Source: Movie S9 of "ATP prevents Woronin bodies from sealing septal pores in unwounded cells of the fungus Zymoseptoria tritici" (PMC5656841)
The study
The authors rupture single cells of this multicellular wheat pathogen with a laser and use live imaging and electron microscopy to study Woronin bodies, small organelles found near the pore in the septum (cross-wall) between neighbouring cells.

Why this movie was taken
It follows a Woronin body protein and the plasma membrane together after one cell is injured by a 405 nm laser pulse. Cells express ZtHex1-eGFP (major Woronin body protein; some may also be cytoplasmic) and mCherry-ZtSso1 (a plasma membrane syntaxin, which also marks the septum). Top: Hex1, grey. Middle: Sso1, grey. Bottom: merge, Hex1 green, Sso1 red, overlap yellow. The injured cell is not labelled in the frames. The clock shows seconds and milliseconds after wounding, 0 to 12.916 s, 87 frames, about 0.15 s apart. Scale bar 1 µm.

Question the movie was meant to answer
How are the Hex1 and Sso1 signals distributed around the septum after injury, and how do they relate to each other over time?

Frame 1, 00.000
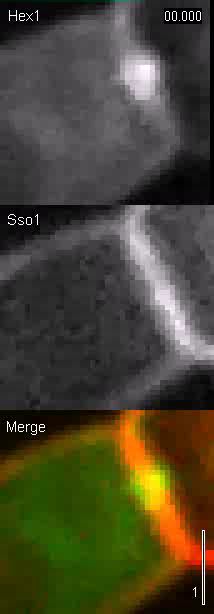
Two neighbouring cells of a *Z. tritici* filament meet at a septum, a cross-wall lined by plasma membrane on both faces and pierced by a small pore. In filamentous ascomycetes such pores let cytoplasm pass between cells, so one ruptured cell could drain its neighbours. Woronin bodies, peroxisome-derived organelles with a dense core of self-assembled Hex1, stay near the pore and can plug it after injury. The experiment asks whether Hex1 shifts relative to the septal membrane, marked by the syntaxin Sso1, once pressure is lost on one side.

At the start of the clock, Hex1 is already concentrated in one focus at the septum, overlapping Sso1 and extending slightly off the membrane line. The focus probably marks the pore region. At about half a micrometre it could be several Woronin bodies blurred together: in this fungus three or four bodies of about 130 nm sit beside each pore of about 40 nm (PMC5745230). Sso1 is brighter along the septum than the side walls, as expected from two closely apposed membranes, and shows no pore gap, which would be too small to resolve. One cell retains diffuse Hex1, probably cytoplasmic protein; the other has little, with a higher diffuse Sso1-channel signal, possibly a vacuole holding mCherry. That asymmetry does not identify the ruptured cell, because in the study's labelled examples (Movies S7 and S8) injured cells still hold diffuse Hex1 when the clock starts. Overlap alone cannot show that the pore is sealed.

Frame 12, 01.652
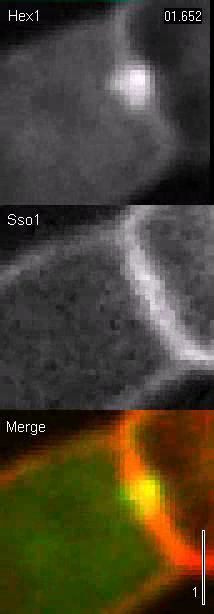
The septum is yielding to a pressure difference: its membrane line goes from nearly straight to bowed into the Hex1-rich cell, gradually over about 1.5 s. Its middle advances about 0.12 µm, while its attachments and the side walls also slide by up to 0.1 µm, so only about half of that advance is true bending. A flexible cross-wall bulges toward lower pressure, and after laser rupture in this fungus the septum bends toward the injured cell (PMC5745230), so the Hex1-rich cell is probably the one that lost turgor.

The Hex1 focus shifts by roughly 0.15 µm with the bowing septum and keeps overlapping Sso1, with a small extension into the Hex1-rich cell. That suggests the Woronin bodies are held at the septum, either tethered or lodged at the pore, rather than moving freely in the cytoplasm. A sustained bulge would fit restricted flow through the pore, but does not prove sealing. Diffuse Hex1 dims slightly, which could be leakage or bleaching.

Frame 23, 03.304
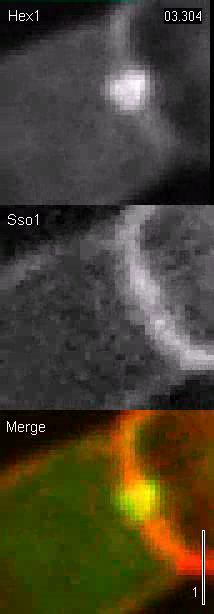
The septum keeps giving way at much the same pace: over these 1.65 s its middle bows about another 0.1 µm into the Hex1-rich cell and the curve roughly doubles in depth. That continued, same-direction bulge supports the Hex1-rich cell as the low-pressure side, and shows that the cross-wall has not yet reached the point where its stiffness balances the pressure difference. Diffuse Hex1 in that cell falls by about a tenth while the area across the septum does not dim, so soluble protein is probably leaking through a wound; bleaching should have dimmed both.

The Hex1 focus moves with the membrane by less than 0.1 µm and still overlaps Sso1, which again favours Woronin bodies held at the septum. Its small extension toward the Hex1-rich cell becomes less distinct and the focus looks rounder, perhaps because the bodies pack or rotate slightly, but this is near the resolution limit. The focus in the latest frame also looks slightly less rich in Sso1, but Sso1 is weaker along the side walls too, so bleaching or a small focus change is likelier than membrane loss at the pore. No new Hex1 focus arrives.

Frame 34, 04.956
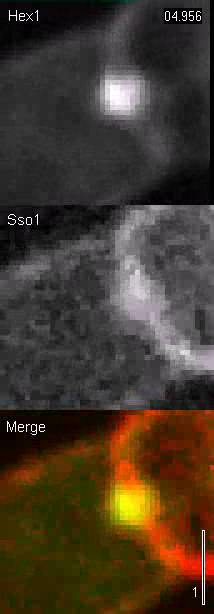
The Woronin body cluster stays with the septum as the cross-wall creeps on: the Hex1 focus moves about 0.13 µm further into the Hex1-rich cell, in small steps alongside the membrane. Its bright core stays compact, and no second focus joins or leaves, so the bodies still look held at the septum, presumably near the pore.

Diffuse Hex1 in the Hex1-rich cell falls by about a third while the focus stays bright. The area across the septum dims only about half as much, so bleaching or display rescaling can explain the shared part but not the rest. Loss of soluble protein through a wound would explain it and fits that cell being the injured one; recruitment into the focus could add a little.

Hex1 briefly extends past the membrane toward the Hex1-rich cell, then overlaps Sso1 more evenly. From about 4.5 s Sso1 forms a thicker patch beside the focus, first about 1.4 and then about 1.5 times as bright as the septum on either side. Membrane may be gathering or folding around the bodies. Most of the rise so far comes from the flanking septum fading, so the patch needs to persist before I call it recruitment.

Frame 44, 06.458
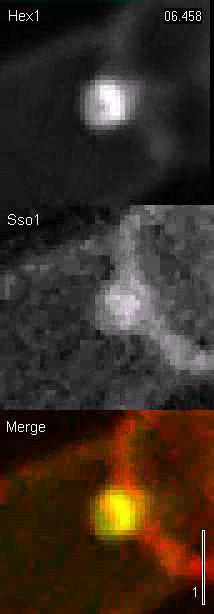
Plasma membrane is probably gathering around the Woronin bodies at the septum, presumably at the pore. The Sso1 patch persists and rounds up, rising steadily from about 1.5 to 2 times the brightness of the flanking septum, which itself weakens. By the end it largely coincides with Hex1. The deformation also becomes local: the Hex1 focus moves about 0.2 µm further into the Hex1-rich cell, but the septum on either side does not follow equally, so a smooth bow becomes a small protrusion.

From about 6.3 s the protrusion starts to change inside. Hex1 thins on the side facing the Hex1-rich cell and stays bright in a band on the septal side, and by 6.46 s a faint dimple separates the two. The compact Woronin body cluster is therefore beginning to open or to be pushed aside. Pressure may be pushing the bodies and attached membrane out from the pore, or membrane may be folding or fusing around them. Sso1 is a syntaxin, so vesicle fusion is possible, but no vesicles are visible. GFP bleed-through could contribute, although a bright free Woronin body in the study's Movie S6 gives no Sso1-channel signal.

Diffuse Hex1 in the Hex1-rich cell nearly halves, again more than across the septum, which supports leakage.

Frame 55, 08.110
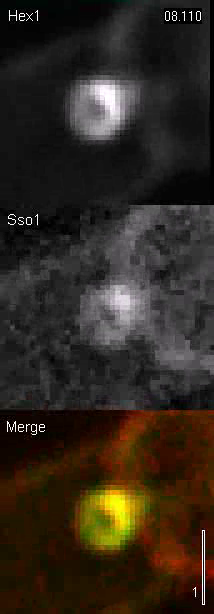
The septal plug is probably ballooning into the Hex1-rich cell, pushed by the intact neighbour's higher pressure. The Hex1 focus, already slightly dimpled, opens into an uneven ring: the dim centre is shallow and unsteady until about 7.1 s and clear from 7.2-7.5 s. The structure widens from roughly 0.7 to 0.9 µm. Nearly all of this growth, about 0.2 µm, is on the side facing the Hex1-rich cell, while the septal side stays in place.

Sso1 forms a similar, fainter ring that follows the Hex1 rim, so plasma membrane may now surround a pocket with Hex1 at its edge. Both proteins remain strongest in a crescent next to the septum. Thinly stretched membrane carrying redistributed Hex1, or several Woronin bodies spread around the pocket, would fit. This refines my earlier idea of membrane folding around a compact cluster. The study's Movie S8 shows the same one-sided ballooning into a labelled injured cell in two of four ruptures, followed with Hex1 alone. Defocus can turn a bright spot into a ring, but would not hold one edge still while the other advances. GFP bleed-through could still add to the Sso1 ring, so a closed hollow compartment is not proven.

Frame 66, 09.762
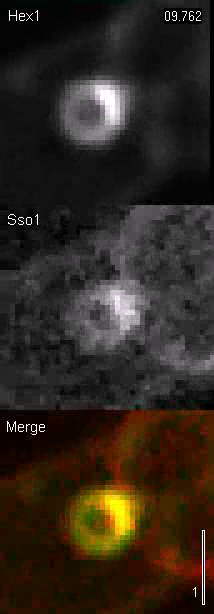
The balloon at the septum keeps inflating into the Hex1-rich cell, but more slowly: its leading edge advances about 0.12 µm, against about 0.2 µm in the previous interval, while its septal side barely moves. The structure is now a little over 0.9 µm across. Falling pressure, rising membrane tension or slow inflow could each explain the slowing. It does not visibly burst or detach, so if this is a pocket, it is still holding.

Hex1 now outlines a more complete ring around a wider dim centre, although that centre partly fills in around 9.0-9.2 s before clearing again. The persistent, one-sided growth makes simple defocus unlikely.

The rim remains polarised. Hex1 and Sso1 overlap most strongly in the septal crescent, probably where the Woronin bodies and apposed membranes remain anchored. The expanding side has less of both, as thinly stretched membrane with some Hex1 spread along it might look; their true ratio cannot be compared because Hex1 in the crescent is saturated. Sso1's weaker ring has moved outward together with the Hex1 rim, which fits membrane enclosing the pocket, although GFP bleed-through could contribute.

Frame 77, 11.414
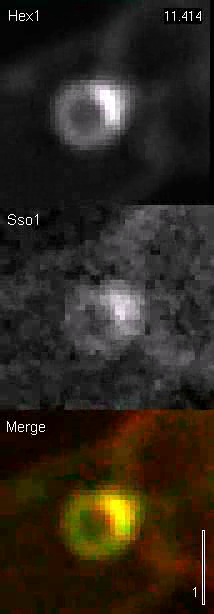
The balloon on the septum is still creeping into the Hex1-rich cell, which suggests that the intact neighbour still pushes on it. Its leading edge advances about another 0.07 µm, roughly half as far as in the previous interval, so inflation is slowing but has not stalled. The septal side stays anchored, and nothing visibly bursts or detaches.

As the dim centre widens, the expanding Hex1 rim becomes fainter while the septal crescent stays bright and compact. That would fit a limited pool of Hex1 thinning over a growing surface, with most Woronin body material held at the septum, although bleaching could dim the rim and a saturated crescent could hide its own loss.

Sso1 remains concentrated with Hex1 in that crescent. Its weaker ring looks patchy in single frames as the Sso1 channel fades, but the signal along the Hex1 rim stays above the surrounding cytoplasm throughout and moves outward with that rim. A stretched, Sso1-poor plasma membrane around the pocket therefore remains the best fit, though the signal is too weak to show that it is continuous.

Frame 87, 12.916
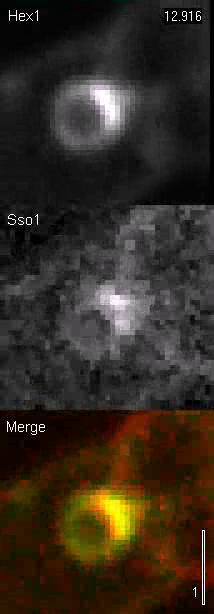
The balloon on the septum is still growing slowly. Its outer edge advances about another 0.07 µm, much the same as in the previous interval, so the push from the intact neighbour is probably not yet balanced by tension in the pocket's boundary. It reaches just over 1 µm across and stays attached, with no visible rupture.

Hex1 still forms a closed but uneven ring, and the bright septal crescent now curves more clearly along the pocket's edge. Woronin body material is therefore probably flattened against the pocket where it meets the septum, although a shell of Hex1 protein is also possible.

Sso1 remains strongest in that crescent, in line with the flanking septal membrane. Its faint ring persists, still lies along the Hex1 rim and surrounds a dimmer centre, which supports plasma membrane around the pocket, although some bleed-through from Hex1 remains possible. The study's authors also read this balloon as derived from plasma membrane (Movie S9 caption). Over the whole movie, Hex1 and Sso1 stay together at the septum while a Hex1-rimmed pocket develops toward the probable injured cell; pore sealing itself is not shown.

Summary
Fungal cells of one filament share cytoplasm through a septal pore, so a ruptured cell threatens its neighbours. Woronin bodies, built around self-assembled Hex1, wait near the pore and plug it in ascomycetes. Here, Hex1 was already concentrated at the Sso1-lined septum at 0 s. The septum bowed steadily into the Hex1-rich cell through 3.3 s, and diffuse Hex1 in that cell fell more than across the septum, so it was probably the injured one, leaking and without turgor. The Hex1 focus moved with the membrane, as if held there. From about 4.5 s, Sso1 became enriched at the focus, and by 6.5 s the two signals largely coincided in a local protrusion. From about 6.3 s Hex1 thinned on the far side, and by 7.2-7.5 s the focus was a clear ring. It grew into the Hex1-rich cell, fast at first (about 0.12 µm/s) and then at about 0.04 µm/s, reaching about 0.9 µm by 9.8 s and just over 1 µm by 12.9 s, still growing. A crescent rich in both proteins stayed at the septum. The ring probably outlines a pressure-driven, membrane-bounded pocket; its one-sided growth makes defocus unlikely.

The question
Largely answered. Hex1 sits in one focus overlapping the septal Sso1 line from 0 s and stays associated with it throughout. Sso1 begins spread along the septum (0 to 3.3 s), then becomes concentrated at the Hex1 focus (about 4.5 to 6.5 s), partly because the flanking septum fades. After about 7.2 s, both form a ring reaching into the Hex1-rich cell, with the strongest overlap in the septal crescent (9.762 and 12.916 s). Sso1 around the rest of the ring is faint but persistent and moves outward with the Hex1 rim. The authors read such balloons as derived from plasma membrane (Movie S9 caption), which this fits. Bleed-through is a weak alternative, since a bright free Woronin body in Movie S6 gives no Sso1 signal. Hex1's arrival, if wound-induced, preceded the clock. The injured cell is unmarked, the pore is unresolved and Sso1 fades, so the movie does not show sealing or a complete membrane enclosure.

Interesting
1. A Hex1-rimmed pocket grows to one side of the septum (about 6.5 to 12.9 s), as in two of four ruptures in Movie S8. It could be membrane pushed through the pore, or the injured cell's septal membrane lifted off by fluid leaking past the plug. I am confident of the one-sided growth and fairly sure it is hollow. Z-stacks, single-colour controls and correlative electron microscopy would test this.

2. Sso1 becomes enriched at the Hex1 focus from about 4.5 s. Existing membrane could fold there, or syntaxin-dependent fusion could add new membrane. My confidence is good that the patch is real and low on its cause. Photobleaching Sso1 at the septum, labelling secretory vesicles and repeating this in *hex1* deletion cells would help.

3. The septum bows before the pocket appears, apparently toward the injured cell, and the pocket slows as it grows. The septum may act as a compliant pressure barrier. I am confident about the bowing and fairly confident about its direction of pressure, because the low-pressure cell also loses its diffuse Hex1. Marking the injured cell, recording before wounding and varying external osmolarity would test it.

